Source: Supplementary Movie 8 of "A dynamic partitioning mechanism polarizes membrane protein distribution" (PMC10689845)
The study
The authors ask how membrane proteins are distributed over the plasma membrane during signalling activity, using live imaging of Dictyostelium, macrophage-like and neutrophil-like cells.

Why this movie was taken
It tests a lipid-anchored peptide in a mammalian cell with its cytoskeleton inhibited. A RAW 264.7 macrophage-like cell was treated with the ROCK inhibitor Y-27632 (50 µM), allowed to spread on an antibody-coated coverslip (frustrated phagocytosis), given hypotonic shock, then incubated with the actin polymerization inhibitor Latrunculin A (5 µM) for 20 min before imaging. The substrate-attached surface is viewed. Left: R(+8)-Pre, a prenylated peptide with +8 charge (GFP-tagged). Middle: PIP3 (by the methods, probably the sensor PHAkt-mCherry), used as a marker of signalling network activation. Both are inverted greyscale, darker meaning more signal. Right: merge, R(+8)-Pre green, PIP3 magenta. The clock is probably min:s, from 00:00 to 33:57; about 7 s per frame, inferred from clock and frame count. Scale bar 10 µm.

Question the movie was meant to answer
How are R(+8)-Pre and PIP3 distributed over the membrane relative to each other, and does this change over time, under these inhibitors?

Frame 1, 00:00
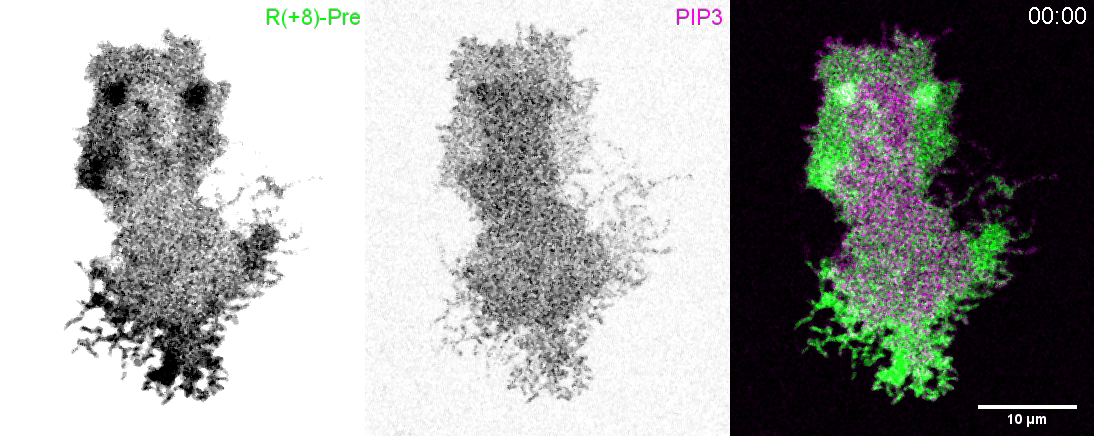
The ventral membrane of this macrophage-like cell is already split into domains, before any change over time can be judged. Spread on antibody, its Fc receptors normally drive PI3K to make PIP3, which PTEN and SHIP phosphatases remove; PIP3 marks active "front" membrane and helps trigger actin assembly. R(+8)-Pre has no known signalling job: its prenyl tail inserts in the inner leaflet and its positive charges favour anionic lipids, so it probably reports surface charge as well as lipid affinity. With latrunculin blocking actin polymerization and Y-27632 blocking ROCK-driven contractility, the movie asks whether signalling alone can sort such a peptide.

R(+8)-Pre is concentrated in flank patches of the upper lobe, a side patch and the ragged lower margin, while the PIP3 sensor is stronger along the middle of the upper lobe and weaker on those flanks. The separation is partial: the two mix across the lower body, and one round R(+8)-Pre-rich spot also carries sensor. Locally stacked membrane could raise both signals there, and cytosolic sensor may add to the central signal. The thin, branched processes are probably adherent membrane left as the edge withdrew after actin loss, though that retraction preceded this frame.

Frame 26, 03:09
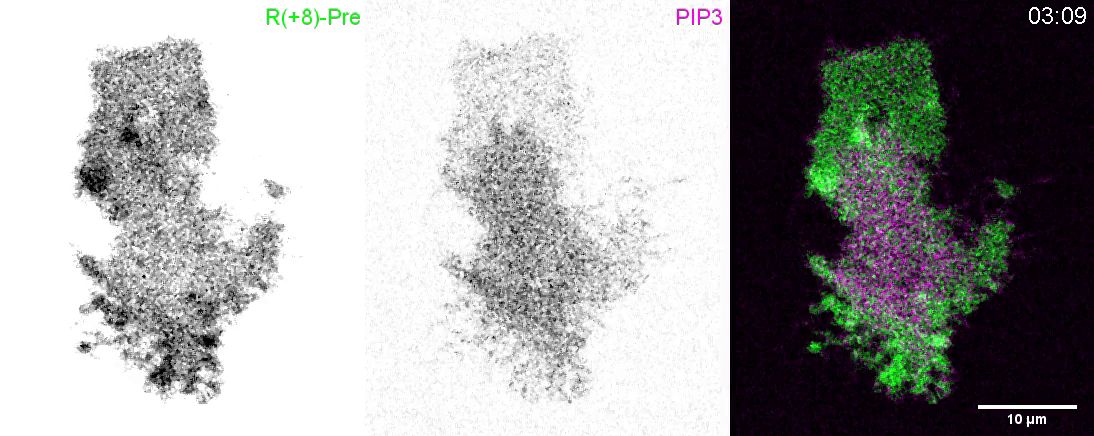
The PIP3-rich domain draws back through the upper lobe, and R(+8)-Pre comes to dominate the membrane it leaves. By about 01:24 the sensor has a rounded front below the lobe's tip, and by 03:09 that front has retreated roughly 5 µm, at about 1.6 µm/min, while the lobe keeps much of its footprint. The membrane has therefore not simply peeled away. Probably PI3K activity falls there, or PTEN and SHIP gain the upper hand, ending the active state locally, although thinning of the lobe and loss of cytosolic sensor could contribute.

The round peptide spot travels with that front, moving about 3 µm inward and down the lobe by 01:52 before it disperses around 02:20-02:41; a dense spot sits at the front again by 03:02. A fold or pool of peptide pushed along by the PIP3 edge would fit.

R(+8)-Pre evens out across the vacated lobe as its concentrated flank patches fade or shift, suggesting redistribution by diffusion or membrane exchange. With both drugs present, this probably does not need new actin assembly or ROCK-driven contraction. Separation remains incomplete in the lower body. The lower margin looks blunter and both signals dimmer at 03:09, so a focus change may contribute.

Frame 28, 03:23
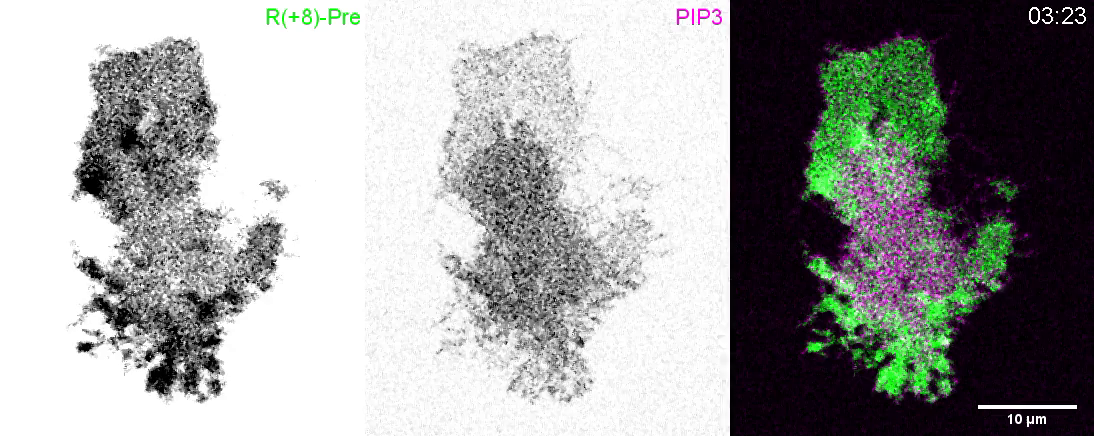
The PIP3 domain probably continues to draw back slowly over these 14 s: its front in the upper lobe slips about 0.3-0.5 µm, no more than the earlier rate predicts, while R(+8)-Pre remains stronger beyond it, in the side lobe and along the lower margin. The interval is too short to show that the boundary has stabilised. Membrane lipids commonly diffuse several micrometres in this time, so an edge that stays this distinct probably depends on continued local PIP3 production and removal, or on restricted diffusion. The peptide is depleted from the PIP3-rich centre but not excluded.

Both signals strengthen across most of the attached membrane, but the fine processes at the margins stay blunt and both channels stay grainy. A change in acquisition or display explains this better than recovered focus or simultaneous recruitment of both probes. R(+8)-Pre's upper right flank patch looks darker only because the whole lobe does; relative to the lobe it is weaker than at the start, so the evening-out of peptide across the vacated membrane still holds. The dense peptide spot sits against the front, beside a small peptide-poor gap.

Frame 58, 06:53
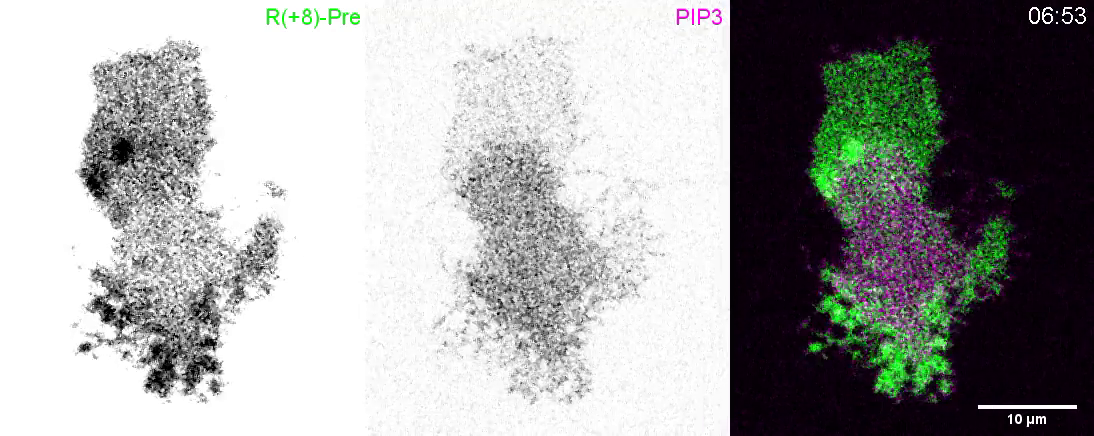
The PIP3 domain gives up a little more of the upper lobe and becomes a compact territory through the middle of the cell. Its front withdraws about 1-2 µm in three and a half minutes, much more slowly than before, and its irregular tip becomes a broader, flatter edge. Local PIP3 removal probably now only slightly outpaces production there.

R(+8)-Pre fills a small gap just ahead of the old front and spreads more uniformly over the vacated lobe, while the right flank patch fades further, which supports redistribution into membrane that has lost PIP3. Two dense spots persist on the left flank, the rounder one shifting about 1 µm with the front; stacked membrane could explain these.

The peptide looks sparser over the PIP3-rich body than in the lobe and lower margin, so the complementary pattern persists under both inhibitors, though overlap remains. Both signals dim overall after 03:58, probably from bleaching or focus, so relative distribution is the safer reading.

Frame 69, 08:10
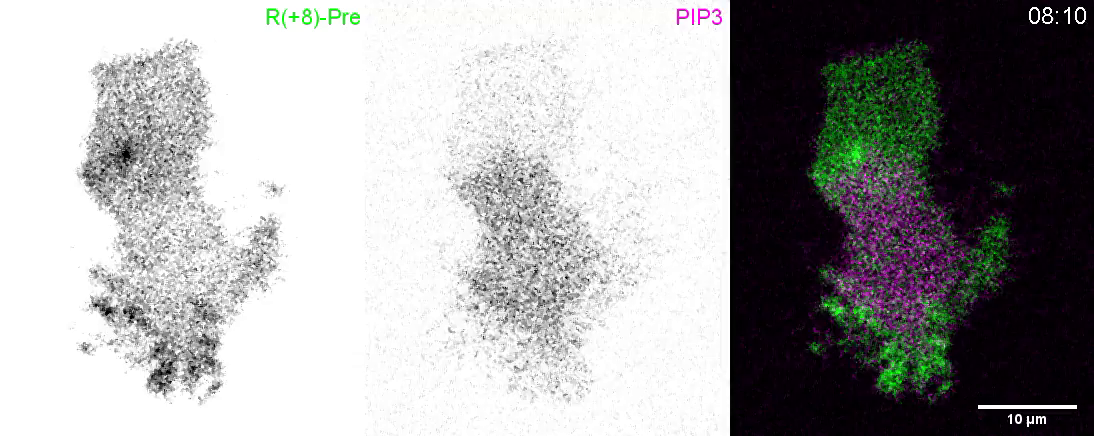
The PIP3 domain keeps losing ground slowly: its front in the upper lobe slips another 0.7-0.8 µm in these 77 s, at a rate no slower than over the preceding minutes. The sensor remains stronger through the mid-body than in the vacated lobe, so an active territory is still maintained without new actin assembly. Removal of PIP3 at its leading edge probably still slightly exceeds production, so the early fast retreat has given way to a creep, not to a steady state.

R(+8)-Pre remains complementary: it fills the lobe, borders the domain in the side lobe and lower margin, and is sparser over the PIP3-rich body. A brief rise over the body around 07:21 does not last. The dense patch at the left flank then thins while the rounder spot beside it persists, still against the moving front. Peptide may be dispersing from the patch into neighbouring membrane, but R(+8)-Pre dims almost everywhere and the fine marginal processes blur, so bleaching or focus drift could explain much of the loss.

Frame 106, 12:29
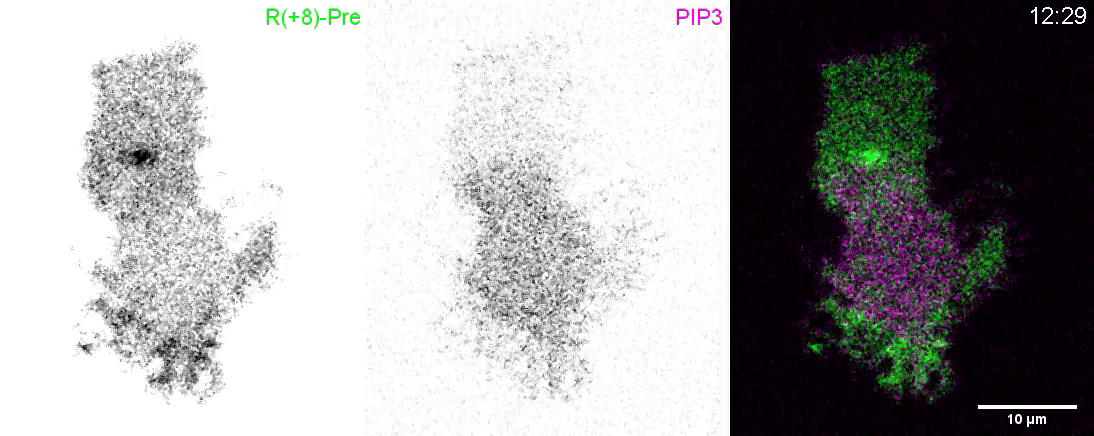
The PIP3 territory is still being maintained four minutes on, with new actin assembly blocked. Its front in the upper lobe gives up about 1 µm at most and the sensor stays strongest through the mid-body, so local PIP3 production and removal probably remain near balance. The step in sensor signal at the front softens as the body dims. That could mean weaker PI3K output, but bleaching would also shrink it.

R(+8)-Pre keeps the complementary pattern, filling the vacated lobe, side lobe and lower margin while staying sparser over the PIP3-rich body. Its rounder spot regains density by 08:52 and persists, moving roughly 1.5 µm inward along the lobe side of the front, so the weakening noted at 08:10 was temporary. Without matching sensor enrichment, the spot could be a local peptide pool or a fold of PIP3-poor membrane.

The lobe narrows slightly and the side lobe becomes slimmer, so attached membrane is probably still slowly withdrawing.

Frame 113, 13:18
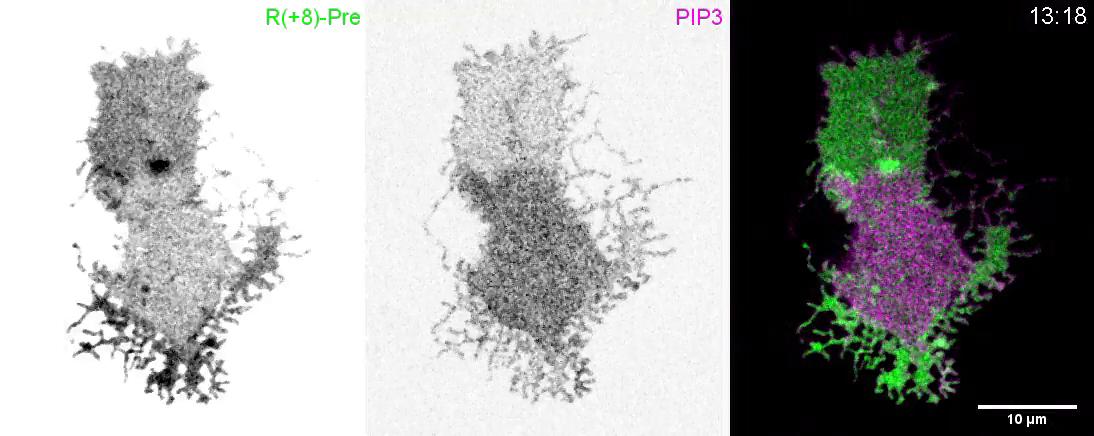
The PIP3 territory proves to be still sharply bounded about ten minutes after its main retreat. Once focus recovers at 13:11-13:18, its front crosses the lobe as an abrupt step, at most about 1 µm further back. The softened step I noted at 12:29 was therefore mainly defocus, not clear evidence of weaker PI3K output. Such a boundary favours continuing local PIP3 production and removal, or restricted diffusion, without new actin assembly.

R(+8)-Pre fills the lobe up to that front and drops over the PIP3-rich body, so the two remain complementary. Branched processes at the lower margin are peptide-rich, whereas many thin ones beside the body show relatively more sensor. Their sudden appearance reflects focus, not regrowth.

The peptide's dense spot now sits about 2 µm sideways, against the front; it may have moved, or focus may reveal another part of a fold. Both probes are strong in the curled left flank, suggesting stacked membrane.

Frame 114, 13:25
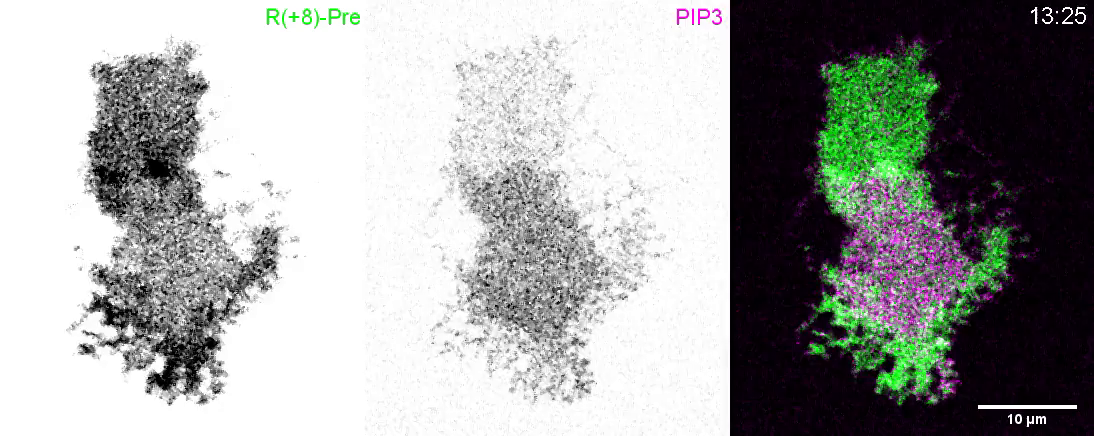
The membrane keeps its two-territory organisation over these 7 s, with no resolvable advance or retreat of the PIP3 domain. The sensor still steps up at the same level across the upper lobe and fills the mid-body, while R(+8)-Pre remains denser in the vacated lobe, side lobe and lower margin. This is too short to test the balance of PIP3 production and removal further, but the boundary again persists without new actin assembly.

R(+8)-Pre appears stronger almost everywhere while the sensor weakens, yet both become grainier and fine processes fade together. Changed acquisition or focus explains this better than sudden peptide recruitment, PIP3 loss or process retraction. The sharpening at 13:18 may therefore owe something to acquisition, not focus alone as I wrote.

The peptide's dense spot stays against the front despite the blur, so its sideways displacement was probably real. The left flank's curl is no longer resolved, leaving stacking there untested.

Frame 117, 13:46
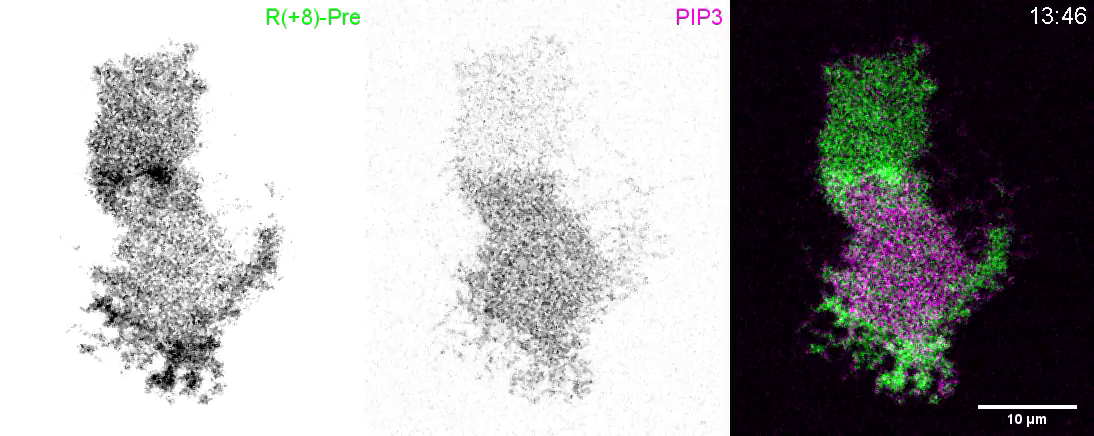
The membrane keeps its two territories over these 21 s, but the PIP3 domain slips back by roughly 0.5-0.8 µm. The sensor's front in the upper lobe and the dense peptide spot against it move together toward the neck, while the attached margins stay put, so the edge is still retreating in small steps and PIP3 removal there has not yet been balanced. R(+8)-Pre still fills the vacated lobe, side lobe and lower margin, and remains sparser over the PIP3-rich body.

R(+8)-Pre loses signal step by step across both territories, undoing much of its rise at 13:25, while the sensor fades less. Because lobe and body dim together, peptide transfer between territories is unlikely; focus or acquisition, with some bleaching, is the likelier cause.

As the surroundings fade, the peptide's dense spot and the left flank stand out as an uneven, narrow band along the lobe side of the front. The band could be peptide held at the PIP3 border or a crease in the membrane there. It was probably less distinct earlier because the neighbouring lobe was so dense, so it need not be newly formed.

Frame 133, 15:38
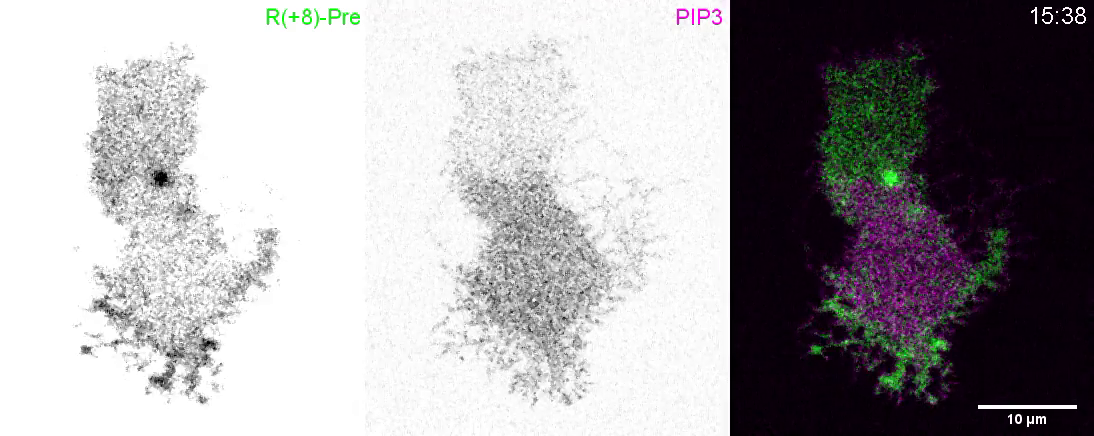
The PIP3 territory keeps its place while the peptide band along its border breaks up. The sensor's front in the upper lobe moves no more than about 1 µm, and R(+8)-Pre stays complementary, denser in the lobe, side lobe and lower margin than in the PIP3-rich body.

By about 14:21 the band has separated into the dense spot and a left-flank patch. The patch then fades into the surrounding lobe by 15:38, while the spot stays against the front as a compact disc. Bleaching alone would not erase one and spare the other, and fine processes are sharp again, so defocus is unlikely. Probably the flank peptide dispersed or a fold flattened. Because the border outlasts the band, the PIP3 edge alone probably did not hold that peptide there, weakening my 13:46 suggestion. The spot, still without matching sensor, could be a peptide-rich vesicle under the membrane or a PIP3-poor fold.

Sensor signal rises from 15:03 together with the background outside the cell, so it is not good evidence of renewed PI3K activity.

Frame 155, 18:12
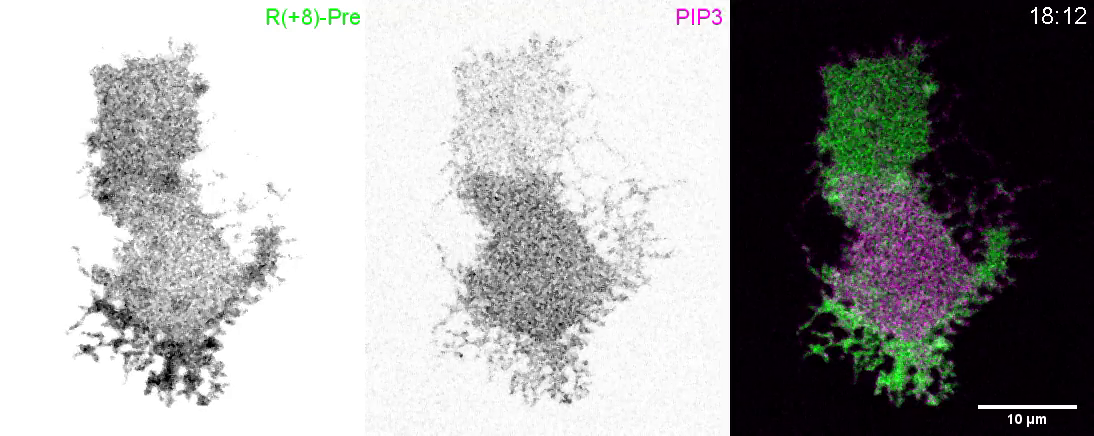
The compact peptide spot at the PIP3 border loosens while the border itself holds. R(+8)-Pre's disc is still dense at 16:06, but at 16:27 only a broader, fainter patch marks its place; a small dense core returns by 16:34-16:41 and then blurs into a diffuse patch by 18:12. Membrane diffusion could disperse a micrometre-sized pool within seconds, so the disc's long survival and partial return suggest a pool confined in a vesicle or fold that changes its contact with the membrane or opens gradually. A vesicle moving in and out of the focal plane would look similar.

The left flank of the neck regains diffuse peptide density, so the loss I noted at 15:38 was not permanent, and its overlap with sensor there again fits uneven or stacked membrane.

The sensor's front moves no more than about 1 µm and forms a crisp step, so PIP3 remains confined without new actin assembly. R(+8)-Pre strengthens in both territories as fine processes sharpen, pointing to focus or acquisition rather than recruitment; the lobe, side lobe and lower margin stay peptide-richer than the body.

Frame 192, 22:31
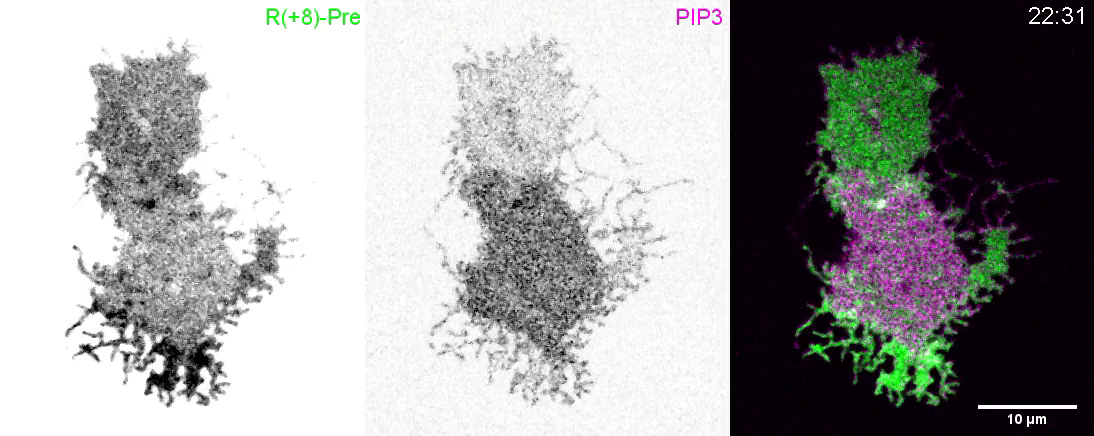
The PIP3 territory still holds its border at the neck, but small heterogeneities appear on both sides of it. In the vacated lobe, a patch about 1-2 µm wide becomes slightly richer in sensor and poorer in R(+8)-Pre from about 20:18-21:07, and persists to 22:31. It develops around a much smaller fixed spot that carries both probes and was already there at 13:18, probably a fold or vesicle. In the surrounding patch, opposite changes argue against simple stacking or detachment, so this may be a weak local PIP3 patch sorting peptide without new actin assembly, perhaps anchored by that structure, though cytosolic sensor could contribute.

At the front, the diffuse peptide patch condenses into a spot again by 18:54-19:36 and then disperses, strengthening the case for a pool that changes its contact with the membrane. A separate spot forms inside the PIP3 domain by 21:28, a few micrometres behind the front. It gathers peptide first and shows extra sensor from about 21:49 to 22:31, which fits a fold or vesicle better than sorting.

R(+8)-Pre dims to 20:18 and then recovers in both territories as processes sharpen, probably through focus or acquisition.

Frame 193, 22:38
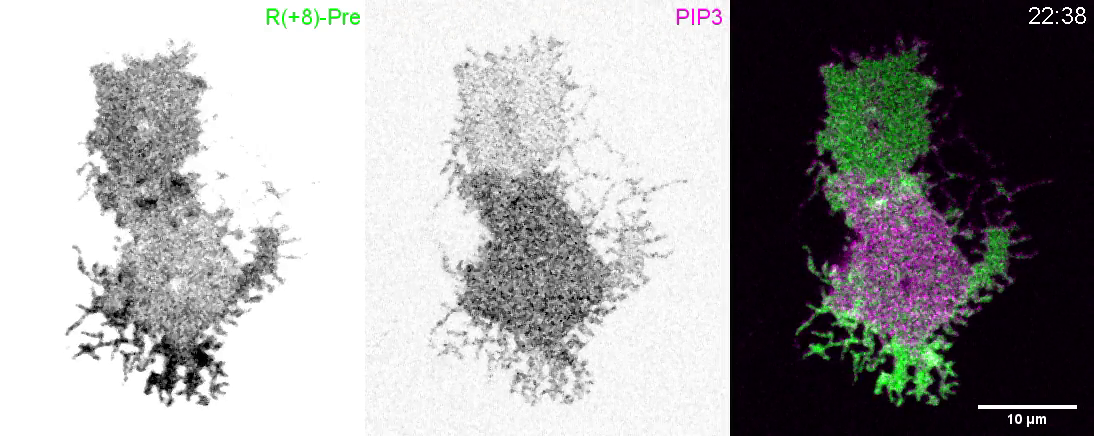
The PIP3 border stays put over these 7 s, and the peptide pools just behind it persist with only small changes. The spot inside the PIP3 domain looks more like a sideways bar, up to about 2 µm long, and the peptide patch on the right flank of the neck looks denser. Both stand out even though R(+8)-Pre dims across the lobe and body. The bar-like outline and the flank density have both come and gone over the last minute, however, so this is probably flicker of confined pools, or a local height change, and not a new rearrangement.

The PIP3 sensor still marks the central spot above its surroundings. This supports my 22:31 reading of a structure carrying both probes, such as a small fold or vesicle against the ventral membrane, since simple sorting would separate them.

In the lobe, the small peptide-poor patch remains slightly sensor-richer, consistent with weak local PIP3 sorting. Neither territory measurably advances, so the overall separation continues under both inhibitors.

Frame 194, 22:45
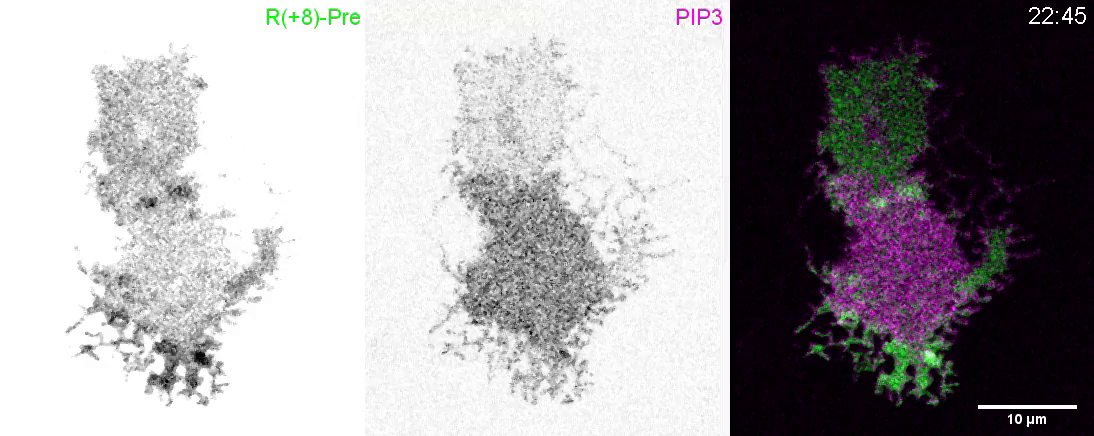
The membrane keeps its two territories, and the peptide pools at the neck persist, though their outlines keep flickering. R(+8)-Pre drops sharply in lobe, body and side lobe together, while the PIP3 sensor weakens less and its front does not measurably move. With no matching gain elsewhere on the attached membrane and fine processes fading too, focus or acquisition explains this better than peptide leaving the membrane or crossing the border.

Against that drop, the central pool stays in place, shorter and rounder, and still carries some extra sensor; the right-flank patch remains distinct. Pools lasting this long fit confinement in folds or vesicles better than free peptide in a flat membrane. In the lower margin, a dense peptide spot with some matching sensor stands out as its surroundings dim; it may be stacked membrane previously masked.

The lobe's peptide-poor patch still carries slightly more sensor, so weak local PIP3 sorting remains plausible.

